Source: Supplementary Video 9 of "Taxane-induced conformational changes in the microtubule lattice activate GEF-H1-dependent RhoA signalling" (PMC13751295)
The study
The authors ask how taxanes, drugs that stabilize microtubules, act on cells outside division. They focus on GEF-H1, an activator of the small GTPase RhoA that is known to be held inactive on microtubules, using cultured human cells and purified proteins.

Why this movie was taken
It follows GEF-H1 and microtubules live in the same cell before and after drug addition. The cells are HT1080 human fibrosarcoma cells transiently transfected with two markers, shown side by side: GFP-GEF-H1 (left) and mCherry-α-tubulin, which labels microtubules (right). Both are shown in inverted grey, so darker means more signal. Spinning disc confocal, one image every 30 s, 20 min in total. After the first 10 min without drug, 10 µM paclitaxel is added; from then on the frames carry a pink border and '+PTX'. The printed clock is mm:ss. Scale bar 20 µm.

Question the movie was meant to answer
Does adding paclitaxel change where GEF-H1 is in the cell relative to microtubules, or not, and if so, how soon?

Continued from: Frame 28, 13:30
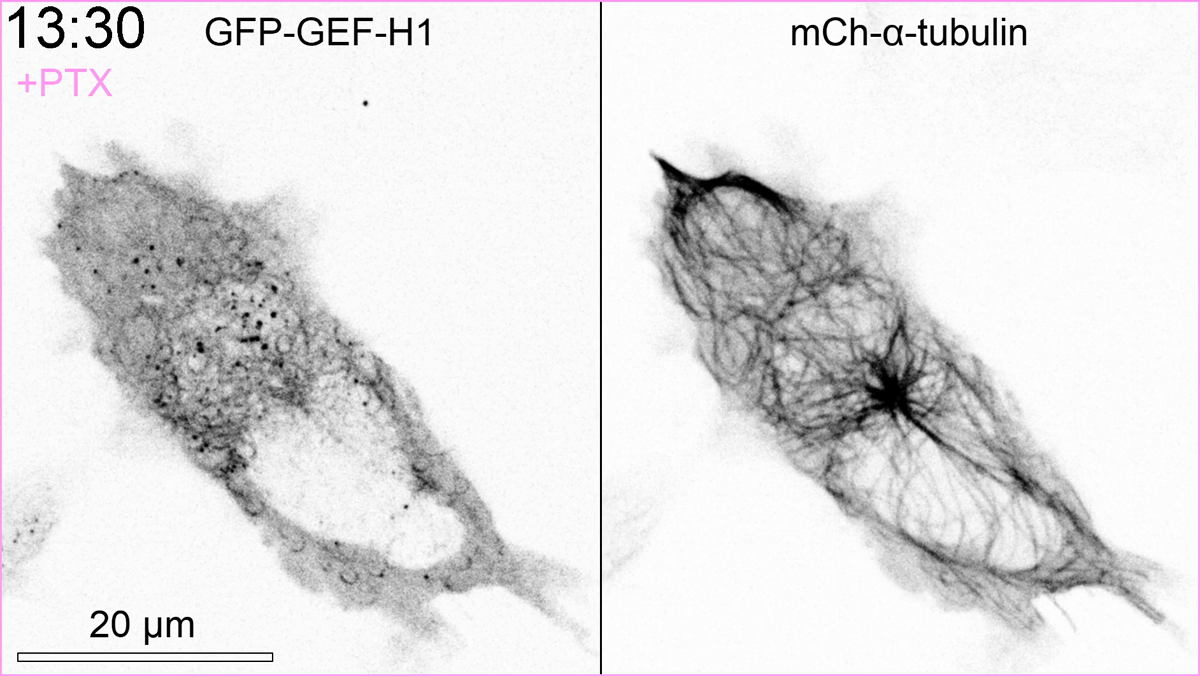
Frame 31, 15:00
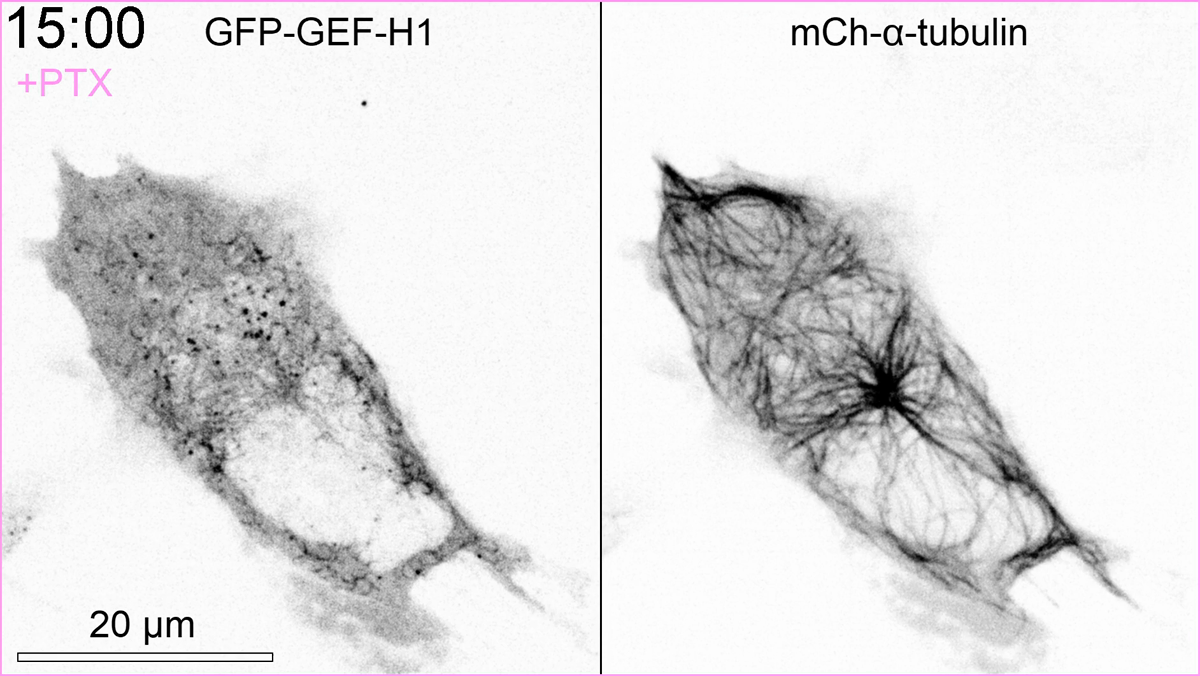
The cell now keeps a small residue of GEF-H1 on microtubules five minutes into paclitaxel, so release is incomplete. Most of the dense tubulin network still has no GEF-H1 counterpart, but short segments persist and stand out along both nuclear flanks. At the centrosome the GEF-H1 patch pales by about a tenth while the tubulin aster stays dense, and faint rays remain discernible by 15:00. GEF-H1 is thus still leaving slowly there, and the fall against unchanged tubulin argues against bleed-through between channels. These sites may retain a lattice GEF-H1 still recognizes. Most rings become less distinct by 14:30 while the dots remain, so the two are probably different structures.

The edges now pull into smooth concave arcs between anchored spikes at the narrowed end and between the tail and the neighbouring lobe, where microtubules gather into a bundle. The far end of the nucleus has started to move in, by 1-2 µm. This shape fits actomyosin tension between adhesions, consistent with RhoA activation by freed GEF-H1 but not proof of it. A thin lamella spreads beyond that lobe from 14:00, so contraction is not uniform.

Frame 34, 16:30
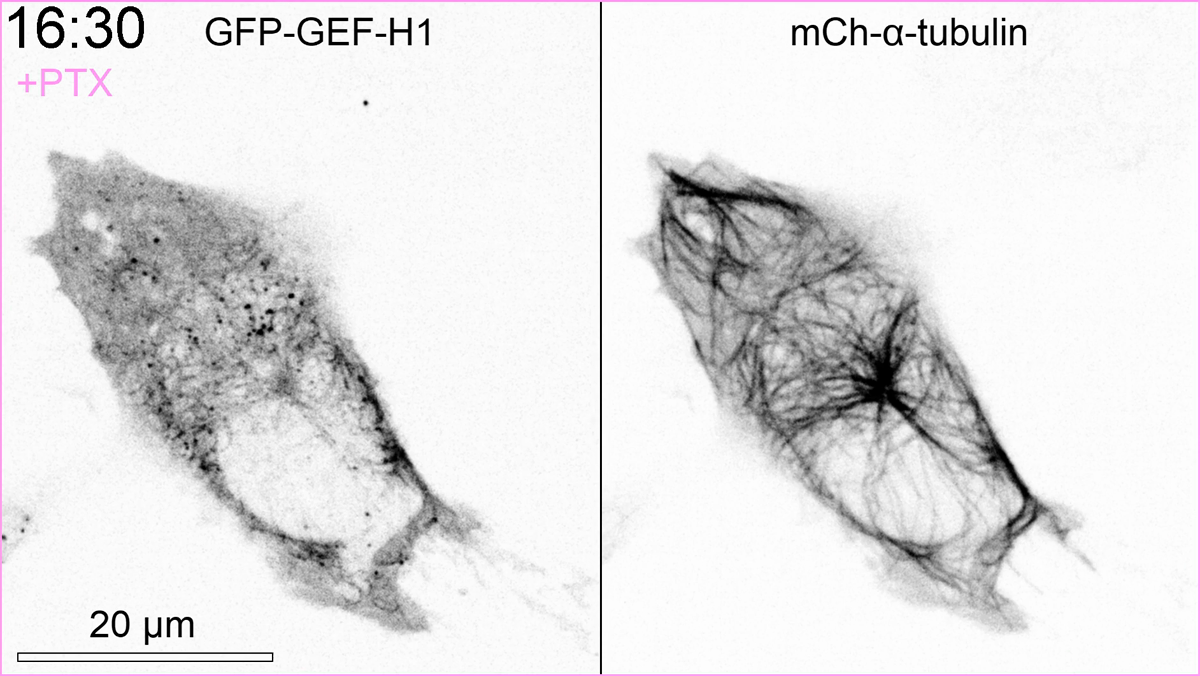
The cell is contracting around its nucleus while GEF-H1 stays off most microtubules. The tail's base is drawn about 4 µm toward the centrosome, the nucleus shortens with it, and the tail withdraws, leaving thin traces that are probably retraction fibres. The neighbouring lamella also shrinks. The centrosome hardly moves, so the end collapses toward a nearly fixed array. Actomyosin driven by freed GEF-H1 through RhoA fits, but a similar tail recoil occurred without drug. At the narrowed end, a thin protrusion fills the concave edge between the spikes, so contraction remains local.

Microtubules pack into a thicker bundle along the shortened nuclear flank, through crowding and perhaps paclitaxel-induced bundling. GEF-H1 segments there look denser, probably because residual binding sites are compacted; the thick bundle and network at the narrowed end still lack matching GEF-H1. Release is thus sustained, without general rebinding.

Pale spaces excluding GEF-H1 appear at the narrowed end from 16:00, with a matching gap in tubulin, possibly macropinosomes or other vacuoles.

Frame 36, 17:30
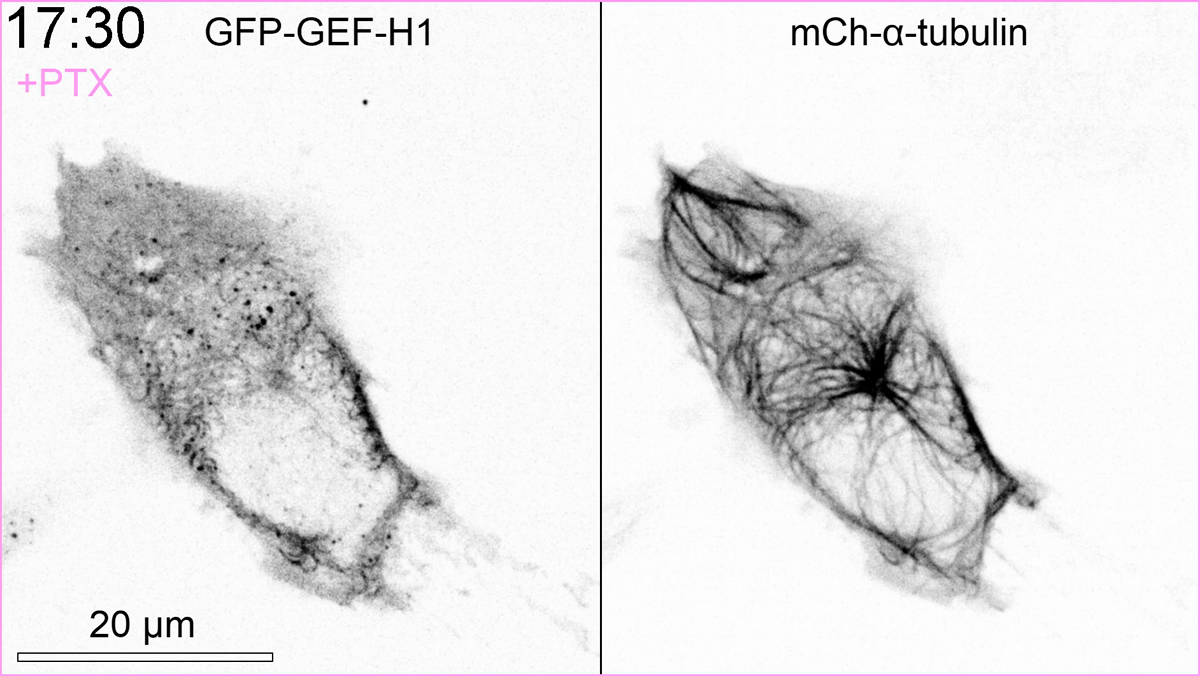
The cell is contracting from both ends, and most GEF-H1 remains off the microtubules. The tail's base and the neighbouring lobe retract a further 2 µm or so, the straight nuclear flank moves inward, and the narrowed end draws back from its spikes, while the centrosome shifts less than 1 µm. This broader contraction fits RhoA-driven actomyosin tension better than the isolated tail recoil before drug, but RhoA activity is still unmeasured.

Residual GEF-H1 stands out more clearly along both nuclear flanks as short, curled segments. Some at the far end lie where tubulin forms small loops, supporting the curled-microtubule explanation for at least part of the rings noted at 13:30. These may be a subset with a lattice GEF-H1 still binds, made clearer by crowding. The thick aster and narrowed-end bundles show no comparable recovery.

The pale spaces give way to a smaller one nearer the cell centre, perhaps a macropinosome moving inward and shrinking, as the narrowed-end microtubules bow into a basket.

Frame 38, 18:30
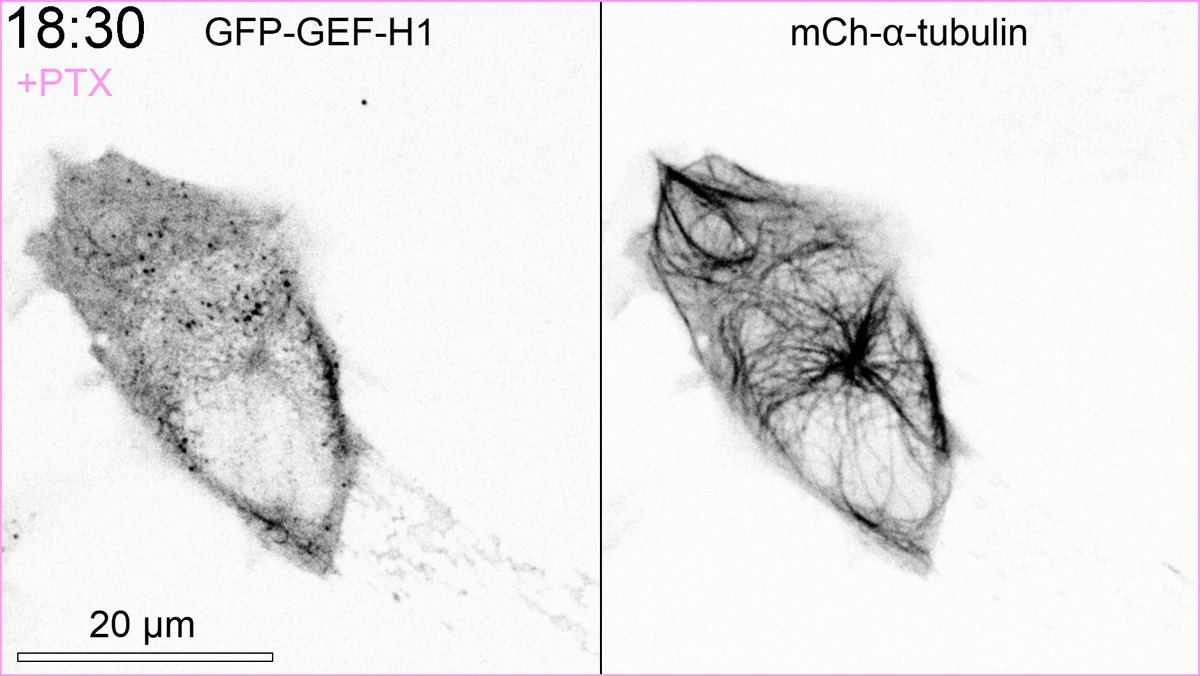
The cell now pulls in its rear about twice as fast as in the previous minute, while GEF-H1 stays off most microtubules. The tail's base draws in about 2.5 µm by 18:00 and roughly 3 µm more by 18:30, the lamella beside it collapses, and membrane fragments are left along the path, so adhesions there are probably giving way under tension. The nucleus tapers as its flank is pulled in. Unlike earlier in this contraction, the centrosome follows, by about 2 µm. The narrowed end fills out between its spikes, but by no more than about 1 µm, too little to call this forward migration. RhoA activated by freed GEF-H1 could supply the tension. The drug-free recoil at 00:30 was larger and faster, but it was a single event followed by re-spreading, whereas this retraction has lasted several minutes.

Residual GEF-H1 remains dense along the compacted nuclear flank and rear edge, but curled segments on the opposite flank become less distinct, so their apparent recovery at 17:30 was not the start of general rebinding. The thick aster and the looped basket still lack a comparable GEF-H1 signal, and the dots persist.

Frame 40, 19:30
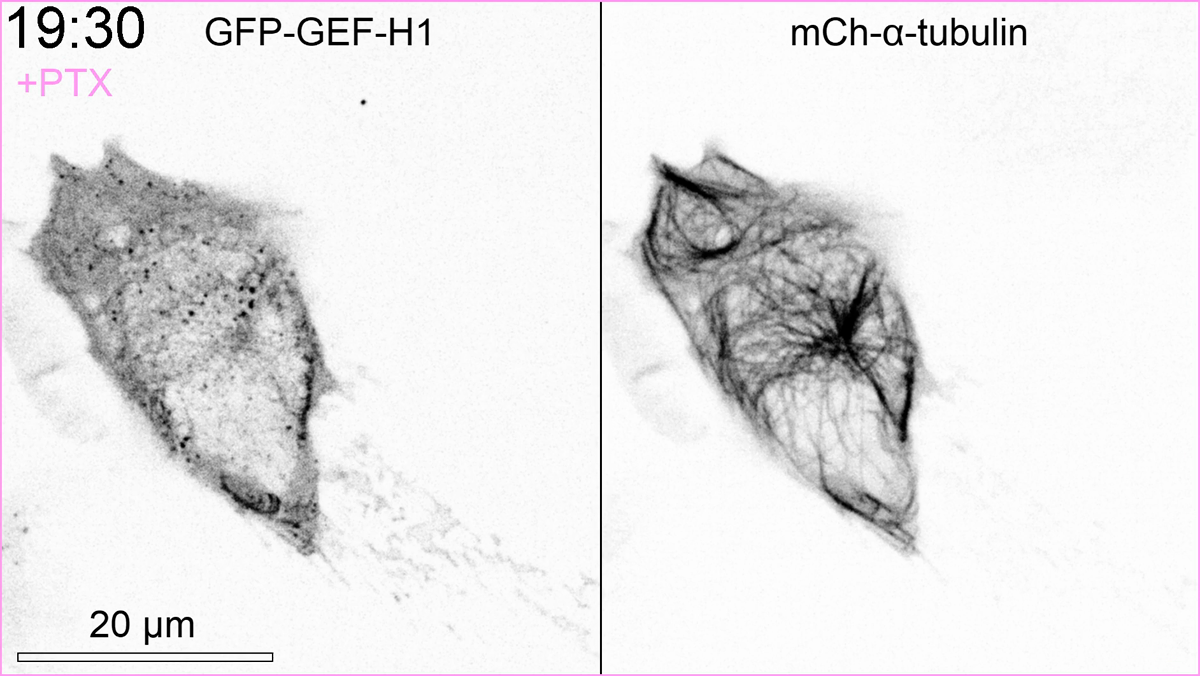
The cell keeps hauling its rear forward, now more gradually, and GEF-H1 remains off most microtubules. The rear tip and straight nuclear flank each move in by roughly 2 µm, leaving a small spike and membrane traces behind, and the centrosome follows by about 2 µm. The narrowed end does not advance: its spikes stay put and the edge between them becomes concave again by 19:30. The cell is therefore shortening under tension rather than crawling. The nuclear profile shrinks with it in both length and width, so the nucleus is being squeezed or pushed up out of the focal plane. A faint veil beyond the other flank, in both channels, is a thin protrusion of this cell or of a neighbour.

As the rear compacts, residual GEF-H1 there resolves into dense curls that match curled microtubules, and short segments are again distinct on the opposite flank. This strengthens the idea of a retained, strongly curved subset, although crowding also concentrates signal. The thick aster and basket remain unmatched, so about nine minutes of paclitaxel have brought no general rebinding. RhoA could be driving this tension, but it is not reported.

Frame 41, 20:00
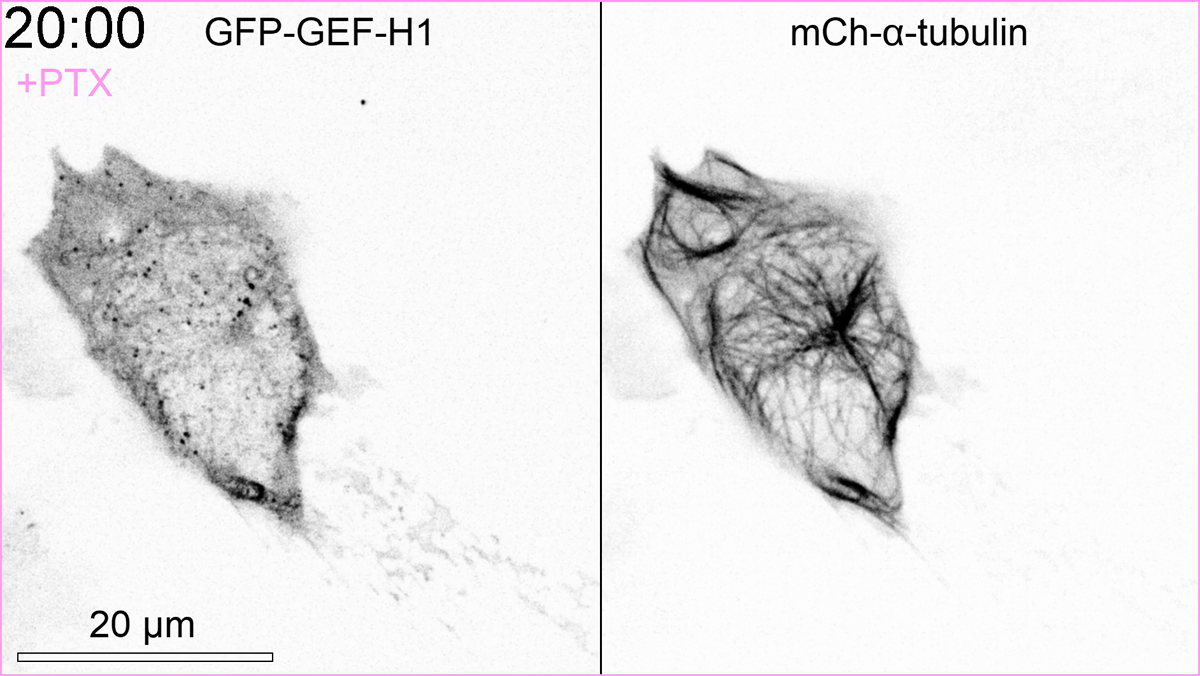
The cell is still shortening as the movie ends, and GEF-H1 remains off most of its microtubules. The rear tip moves in about another 2 µm, leaving fine retraction fibres, and the flank beside the nucleus folds in behind its anchored spike. The centrosome moves less than 1 µm and the narrowed end does not advance, so the rear is being pulled in rather than the whole cell crawling. The nuclear profile is now about 10 µm long, down from about 16 µm at 15:00, and the cell covers about 40% less area than at 12:00.

At the rear, curled microtubules compact into a tight loop, and GEF-H1 marks a matching loop there and a patch on the folded flank. That again fits a retained, curved subset, though crowding still contributes. The aster and basket stay unmatched, and the dots persist.

In this cell, then, paclitaxel displaced most GEF-H1 from intact, thickening microtubules within about a minute, and the loss held for ten. Polymer alone is not enough to hold it, so an altered lattice is the likeliest cause. Whether freed GEF-H1 drives this contraction through RhoA remains untested here.

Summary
GEF-H1 is a RhoA activator that other work finds inactive on microtubules. From 00:00 to 10:00, without drug, this HT1080 cell kept much of its GEF-H1 on filaments, with the rest in haze and dots. Binding was uneven, since the centrosome was tubulin-rich but comparatively GEF-H1-poor. It persisted while the rear recoiled (00:30), microtubules buckled (04:30) and the cell shifted protrusion to its other end (08:00-10:00).

With paclitaxel, GEF-H1 left most filaments by 10:30-11:00, while microtubules stayed intact and the aster and bundles thickened as soluble tubulin fell. A network beside the nucleus lost GEF-H1 more slowly, over several minutes, and a GEF-H1 patch at the thickening centrosome grew until about 12:00, then faded. Dots persisted, as did short segments and curls along the nuclear flanks. The cell began to shrink slightly after 12:00, and from 16:00 to 20:00 it shortened strongly, mainly by pulling in its rear and squeezing its nucleus, without general GEF-H1 rebinding. Polymer alone therefore does not hold GEF-H1. A drug-altered lattice is the likeliest reason, since paclitaxel expands preformed microtubules (PMC10049219), though the movie does not show the mechanism.

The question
Yes. Paclitaxel moves most GEF-H1 from microtubules into a diffuse cytoplasmic pool. The movie answers this clearly for this cell. GEF-H1 marks filaments through 10:00 (compare 00:00 and 07:00), has largely lost them at both cell ends by 10:30, the first drug frame, and leaves few by 11:00. At 12:00 sharp, dense microtubules lack matching GEF-H1, while sharp dots argue against defocus. Release therefore starts within about 30 s, is mostly done within a minute, and holds to 20:00. It is incomplete: flank segments and a rear loop remain. This is one overexpressing cell. In the companion control movie, an HT1080 cell given DMSO keeps GEF-H1 on filaments for ten minutes, so adding fluid alone does not cause release. In companion U2OS movies paclitaxel displaces GEF-H1 but discodermolide, another stabilizer, does not, so stabilization as such is not the cause. RhoA activity is not reported.

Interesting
1. Residual GEF-H1 sits on curled microtubules at the flanks and rear (17:30, 20:00). Strong bending may preserve a lattice that GEF-H1 recognizes. Confidence is moderate, because crowding also concentrates signal. Test: bend paclitaxel-treated microtubules in vitro with purified GEF-H1, and measure GEF-H1 per tubulin against curvature.

2. The centrosome and its nearby radial microtubules carry about a third less GEF-H1 per tubulin than outer filaments through much of the drug-free period. In U2OS cells GFP-GEF-H1 favours tyrosinated over acetylated microtubules (PMC13559774), so older, modified polymer near the centrosome is a plausible cause; competing proteins or access are others. Test: stain for acetylated and detyrosinated tubulin, deplete candidate competitors, and compare endogenously tagged GEF-H1.

3. The cell's area falls only about 6% from 12:00 to 15:00 but about 40% by 20:00, and its length, tail excluded, falls from roughly 50 to 32 µm, so strong contraction follows release by minutes. Freed GEF-H1 may need time to build RhoA-driven tension. A link is plausible, because other work finds paclitaxel-induced contraction to be RhoA- and ROCK-dependent (PMC13559774) and the DMSO companion cell lost only about 9% of its area over a similar time. Confidence in the delay is low: the tail also recoiled without drug, and a companion HT1080 cell with an actin marker contracted and blebbed within 2-3 minutes of paclitaxel. Test: image a RhoA biosensor across many cells with vehicle, GEF-H1 knockdown, catalytically dead rescue or ROCK inhibition.

